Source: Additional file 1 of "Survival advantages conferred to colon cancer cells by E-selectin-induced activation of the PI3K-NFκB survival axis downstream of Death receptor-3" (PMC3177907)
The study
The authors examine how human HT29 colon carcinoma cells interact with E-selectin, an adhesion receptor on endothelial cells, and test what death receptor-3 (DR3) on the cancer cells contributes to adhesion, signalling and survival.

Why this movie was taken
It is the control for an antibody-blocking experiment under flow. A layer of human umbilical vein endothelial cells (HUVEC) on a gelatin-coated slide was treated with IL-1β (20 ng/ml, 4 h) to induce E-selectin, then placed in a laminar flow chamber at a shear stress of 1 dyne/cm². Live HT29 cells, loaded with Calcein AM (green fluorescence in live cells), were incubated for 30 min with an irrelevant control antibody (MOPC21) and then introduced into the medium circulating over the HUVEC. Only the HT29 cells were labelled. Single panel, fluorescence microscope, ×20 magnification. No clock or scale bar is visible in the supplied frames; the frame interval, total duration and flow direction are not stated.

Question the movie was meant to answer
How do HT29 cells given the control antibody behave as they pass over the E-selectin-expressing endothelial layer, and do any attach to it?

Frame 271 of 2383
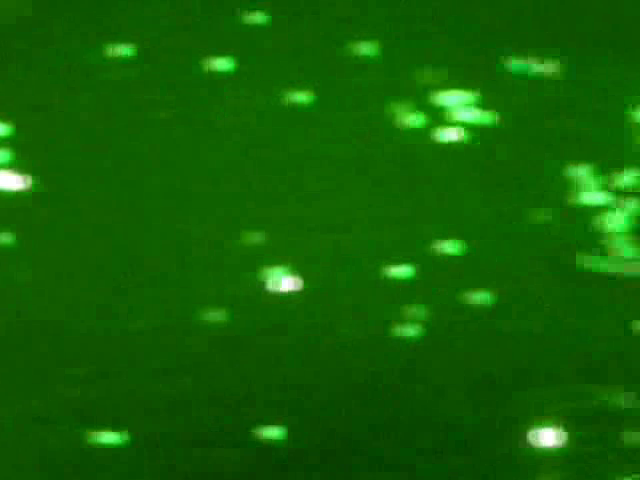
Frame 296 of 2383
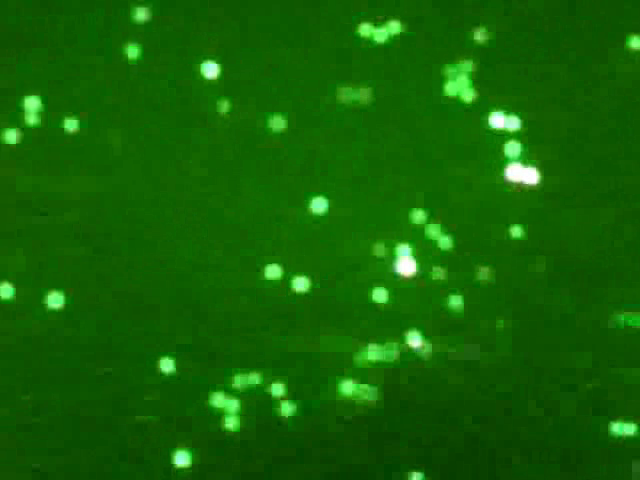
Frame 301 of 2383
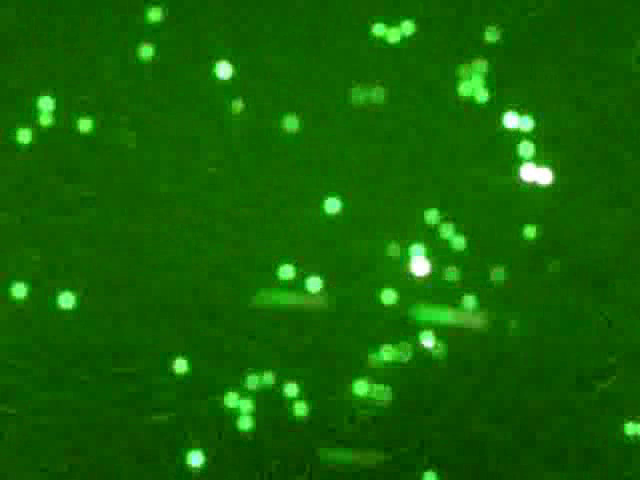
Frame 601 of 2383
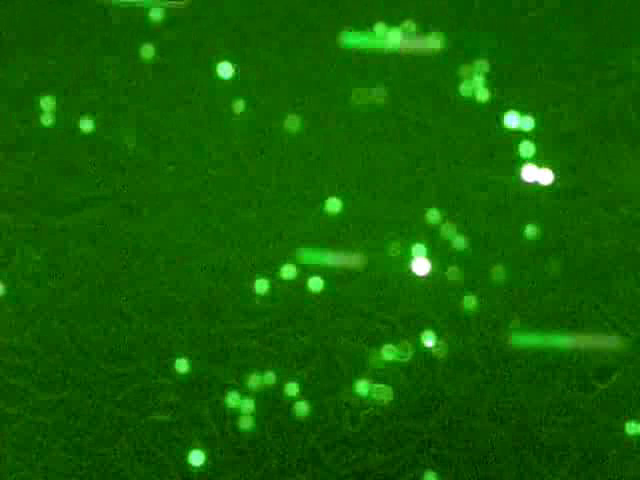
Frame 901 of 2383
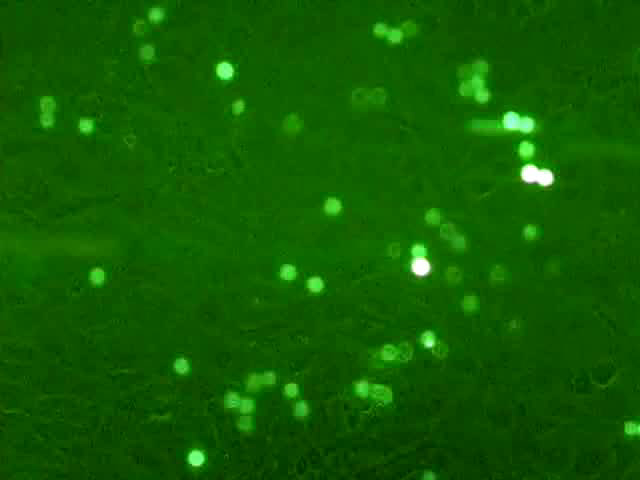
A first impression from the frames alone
Rolling HT29 cells ratchet with the pulse while arrested cells ignore it. Seen: a minority of cells step downstream when passing cells make long streaks and almost stop when streaks shorten, about every 12 frames; residents hold in both phases. Inference: rollers have few bonds, so their speed reads instantaneous drag, while arrested cells have a large margin. The background's 1 dyne/cm² would then be a mean, and peak and slack drag may govern release and capture differently. The long pause beside a resident spans several pulses, so it needs a second brake.

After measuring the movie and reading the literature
Rolling cancer cells step with pulsing flow
In one flow-chamber movie described only by a single shear value, the flow pulses about every 12 video frames, and the few slowly rolling colon cancer cells speed up and slow down with it while 47 attached neighbours stay in place.

Two tests are missing: steady flow at the same mean shear, and a measured flow pulse in the other movies. The claim is therefore limited to the main movie's long still view.

Cancer cells caught by E-selectin roll slowly or stop. The first reader proposed that rollers step with a flow pulse while arrested cells ignore it. The stepping is real. In frames 305-1057, 204 streaks of free cells vary with a period of 12.055 frames, above every shuffle: median 70 px in the strong phase, 36 px in slack. Rollers move 1.64 px per four frames in the strong phase and 0.54 px in slack; 6 of 7 longer roller pieces show this direction, one does not. Five of ten pieces pass an individual test; the rest are short. Forty-seven residents have no net motion and oscillate by 0.075 px, against 0.92 px for rollers.

The main worry was the codec, since compression texture repeats every 12 frames. In the control-siRNA movie rollers step at 12.065 frames and slide by over seven frames in phase, while texture stays at 12.00. The main movie's rollers alone cannot separate the two; its streaks favour 12.055. A window sampled every five frames gives 12.02, against aliasing.

The step period is found in all three other movies but only 4 of 8 windows, and not in the second main window. The negative windows have fewer steps; whether they could have shown it was not tested.

The best explanation is a pulsing pump, probably peristaltic. That is inference: the passages read give a chamber and 1 dyne/cm2 but no pump, and Figure 1 gives counts and stills. Roller speed and streak travel both change roughly threefold, so drag-following suffices and "ratchet" overstates it. Bond number, and separate roles for peak and slack drag in capture and release, are untested.

The long pause is one cell, about four pulses, touching a resident before it swung past. Another roller slowed without such a neighbour, so a contact brake is no better than even.

The nearest opened paper shows colon carcinoma rolling speed proportional to wall shear on selectins (PMC5663538); another shows that undamped peristaltic pumps pulse endothelial chambers (PMC9508572). What is left as new is seeing both together, frame by frame, with HT29 cells. Those facts predict it, so interest is modest. The practical caution is that a nominal steady shear may be a mean around a large pulse.

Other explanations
(a) Codec refresh every 12 frames: about 5% for the main movie. For: texture period 12.00-12.01 in the main movie and file 3. Against: 7.6-frame phase drift in file 3; blur inside single frames; main streak period 12.055; short streaks moving from phase 5 to 9 mod 12 by eye. Not excluded for file 2 (11.97) and file 4 (12.02) taken alone.
(b) Stage or video jitter: about 2%. Residents move under 0.1 px and subtraction leaves the effect.
(c) Aliasing by 4-frame sampling: about 3%. File 4, sampled every 5, gives 12.02 in one window.
(d) Intrinsic bond-by-bond stop-and-go: probably present too, but does not predict a phase shared with streaks.
(e) Pause from contact with a resident: about 50%, n=1. Against: another long roller moved only about 8.6 px in 84 frames with no listed resident within one cell diameter.
(f) Peak and slack drag governing release and capture: not tested.

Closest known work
Nearest: PMC5663538 (opened, passages): colon carcinoma cells (LS174T, Colo205) roll on selectins with instantaneous velocity directly proportional to wall shear stress. Same: roller speed reads drag. Differs: set shears, selectin-coated channels; no pulse or HT29 in the passages returned.
PMC9508572 (opened, passages): undamped peristaltic pumps pulse endothelial flow chambers; dampeners remove it. Same: likely source of the pulse. Differs: no rolling tumour cells in passages read.
PMC3974700 (opened, keywords): HT29 and selectin adhesion; no pump or pulse passage returned.
PMC5799178 (opened, keywords): related colon cancer study; no match for pump or laminar flow.
Seen only as search openings: PMC4694797, PMC3874033, PMC4474963, PMC7013535.
Left as new: phase-resolved stepping of HT29 rollers beside unmoved neighbours in one pulsing field, which the two nearest papers together predict.

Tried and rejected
Streak period in other movies: no valid measurement. The first pipeline fitted non-significant periods in file 3 (9.66 and 9.87, below null) and, folded on 9.66, showed no roller locking; its output was cut before files 2 and 4. A second detector was contaminated by slow cells and missed even the main pulse (power 0.3 at 12.05), so its negatives do not count. One script returned nothing.
Other main windows: frames 1521-1849, streak period 12.09 (power 7.8, null 6.5) with one roller, but ensemble negative; frames 2013-2177, streak period not significant (4.6, null 6.1).
Residents: formally periodic at under 0.1 px, but strongest at 13.6 frames (25.5) rather than at the pulse (21.3); common jitter in file 3 has power 6.1 and 5.4, no null computed.
Streak phase in 150-frame main windows wanders rather than drifting evenly.
Not run: detection power at low step counts; per-track locking counts in file 3.
No search returned phase-resolved selectin rolling.

